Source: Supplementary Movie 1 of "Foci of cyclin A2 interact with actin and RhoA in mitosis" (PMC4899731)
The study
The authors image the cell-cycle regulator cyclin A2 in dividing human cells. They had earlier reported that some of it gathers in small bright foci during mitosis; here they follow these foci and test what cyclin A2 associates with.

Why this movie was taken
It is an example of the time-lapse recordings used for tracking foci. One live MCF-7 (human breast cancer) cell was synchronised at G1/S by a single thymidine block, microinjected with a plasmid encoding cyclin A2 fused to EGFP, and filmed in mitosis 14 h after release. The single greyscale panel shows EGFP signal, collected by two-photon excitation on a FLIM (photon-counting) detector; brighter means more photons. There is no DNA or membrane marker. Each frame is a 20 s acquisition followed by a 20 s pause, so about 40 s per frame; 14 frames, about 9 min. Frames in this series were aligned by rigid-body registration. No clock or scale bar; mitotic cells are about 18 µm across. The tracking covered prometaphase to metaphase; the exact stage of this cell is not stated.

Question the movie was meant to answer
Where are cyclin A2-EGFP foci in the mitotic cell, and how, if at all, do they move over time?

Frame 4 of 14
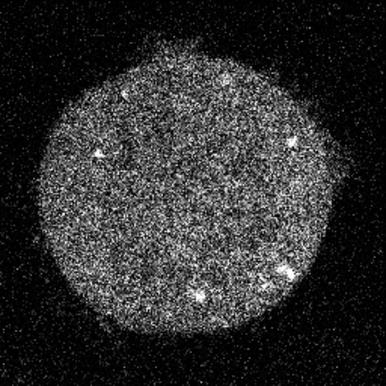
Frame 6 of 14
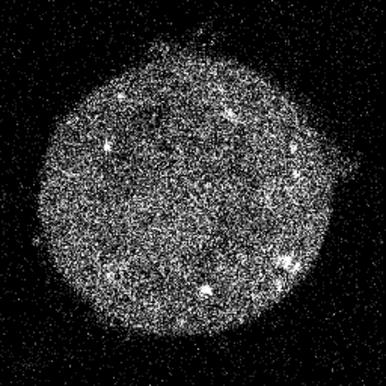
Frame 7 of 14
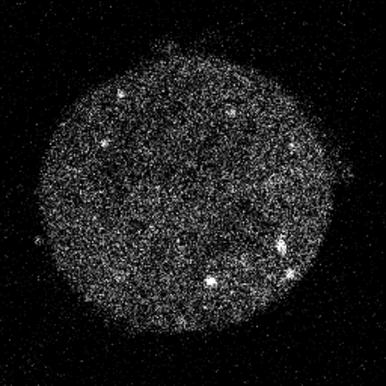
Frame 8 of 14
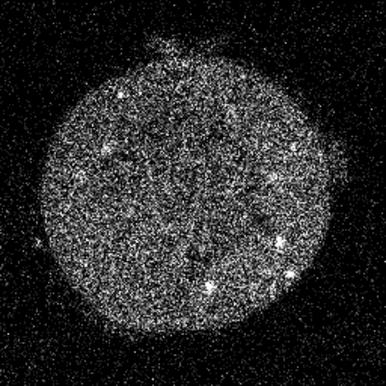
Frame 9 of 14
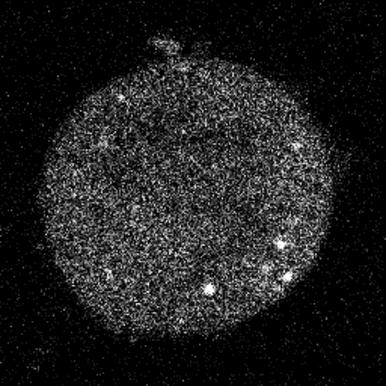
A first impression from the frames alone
A cyclin A2 cluster comes apart in one fast step, then the gap holds. Seen: a compact arc of signal becomes two signals. Their gap goes from about 0.8 to 1.8 µm within one 40 s interval, then stays near 2 µm through frame 9, while foci on the opposite side barely move. In frame 7 the displaced member is elongated roughly along its path. Inference: pure random wandering would not require one fast step and then a stop. Release from a shared tether, a short actin or motor push, or fission of a vesicle or assembly would fit better. The jump is a single event, and neighbours that were merely unresolved could look the same.

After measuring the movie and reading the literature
Neighbouring cyclin A2 spots separate in one interval
Once, in one dividing human cell, neighbouring cyclin A2 spots near the cell edge appear about one micrometre further apart after 40 seconds, most simply because spots that were already separate took a large step of a size the authors had already plotted; what moved them was not tested.

One event, in one cluster of one cell, is all this movie offers, and the tests that would name its cause (depth stacks, faster frames, actin or microtubule labels, drugs) cannot be run. A test I could run, for shared movement of the lower cytoplasm, came out against it.

Cyclin A2 foci sit just beneath the surface of this mitotic cell. The first reader saw a cluster come apart in one fast step and then hold its gap, and suggested a released tether, a push or fission.

The step is in the pixels. The two main spots are 0.60-0.79 µm apart in frames 1-6, 1.79 µm in frame 7 and 2.0 µm in frames 8-9. Whole-cell shift was only 1.6 px, and two far foci moved 0.03 and 0.18 µm. If identities are right, the inner spot's 0.88 µm is the largest of 55 steps. It is stretched near its path in frame 7, which might be motion during the 20 s exposure, although a uniform blur that long would exceed the whole net step.

The description needs correcting. In 6 of 6 frames before the jump, three or four spots fit best, so nothing need have broken. Both main spots move. A third disappears, and three frame 6 spots lie within 0.65-0.92 µm of the frame 7 outer spot. The gap is near 3 µm by the end.

The bottom focus moved 0.56 µm in the same interval, which first suggested a shared flow. But its direction agreed with the inner spot's in only 6 of 12 intervals (p=0.12), it makes such steps in 4 of 13, and background texture showed no usable flow. I drop that reading.

What remains is separate neighbours taking individual large steps (about 50%), or foci crossing the focal plane and swapping identity (30%). Tether release or a private push is possible (10%); fission is unlikely (3%). Light was similar in frames 6 and 7 but fell 28% in frame 8, so it cannot decide.

The source paper largely covers the kind of motion. It reports 29 of 77 fast foci and a likely actin link, plots single steps near 1 µm beside knots of short ones, and its speed histograms extend to 30-40 nm/s, beyond this roughly 22 nm/s step. Its Fig. 1B already shows close pairs of peripheral foci. Bursts of actin-driven mitochondrial movement are known in metaphase.

What is left as new is a single unexplained separation of neighbours. It is ordinary and of low interest.

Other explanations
1. Foci entering or leaving the focal plane, with swapped identities. About 30%. For: third spot lost in frame 7, new spot in frame 9, fading outer spot in 10-12; three possible parents within 0.65-0.92 µm; the paper attributes track ends to focal-plane exit. Against: elongation along the inferred path. Needs stacks; cannot be run.

2. Tether release, or a private motor or actin push. About 10%. For: largest step in the movie, elongation. Against: no tether seen; 40 s sampling cannot tell a jump from a steady run. Needs fast 3D imaging and drugs; cannot be run.

3. Shared local flow of the outer cytoplasm. About 5%. For: bottom focus moved 0.56 µm inward in the same interval. Against: co-movement test failed, texture test uninformative.

4. Fission of one body. About 3%. For: rough light conservation from frame 6 to 7. Against: separate peaks from frame 1.

5. Registration artefact. About 2%. Shift 1.6 px against a 14 px corrected step.

Passive diffusion at the published D_f = 3.3e-6 µm²/s would give about 0.02 µm in 40 s (inference), too small if identity is right; the paper itself fits drift plus diffusion.

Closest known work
PMC4899731 (source, opened): nearest. Same foci, same imaging, fast inward steps, actin proposal. Left as new: only the anecdote that two neighbours in a group separated in one interval.
PMC11076292 (opened at passages): in metaphase, actin drives bursts of randomly directed, transient mitochondrial movement by comet tails (citing Moore 2021). Same burst-then-stop pattern; differs in organelle and in having actin imaged.
PMC7990722 (Moore 2021): tried, not in the open collection.
PMC7795263 (opened at passages): a subcortical actin cloud circles the cortex from prometaphase to anaphase; no cyclin A2 foci.
PMC6163544 (opened at passages): RAB5 endosomes move bidirectionally on spindle microtubules in metaphase; these foci are subcortical.
The earlier cyclin A2 foci paper (source's ref. 6) was not found in two searches, so not checked.

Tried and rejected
- Shared local flow: my earlier reading, dropped. Direction agreed in 6 of 12 intervals, p=0.12.
- Texture flow with foci masked: uninformative, although the same matching found visible foci.
- Drift or registration: rejected.
- Fission of one body: not supported; 3-4 spots in 6 of 6 earlier frames.
- Elongation as two spots: favoured without an ellipse option, disfavoured by 9 BIC units with one. The BIC used a rough pixel-correlation correction, and frame 8 is also stretched (1.6) but its round fit is preferred. Motion blur is possible, not proven: a uniform blur of that width would need about 1.1 µm in 20 s, more than the whole net step (inference).
- Outer-spot elongation (139°): not used, unmasked cell edge alongside.
- Cytoplasm-normalised intensity: rejected, display scaling varies by frame.
- Gap in frames 11-12: unreliable.

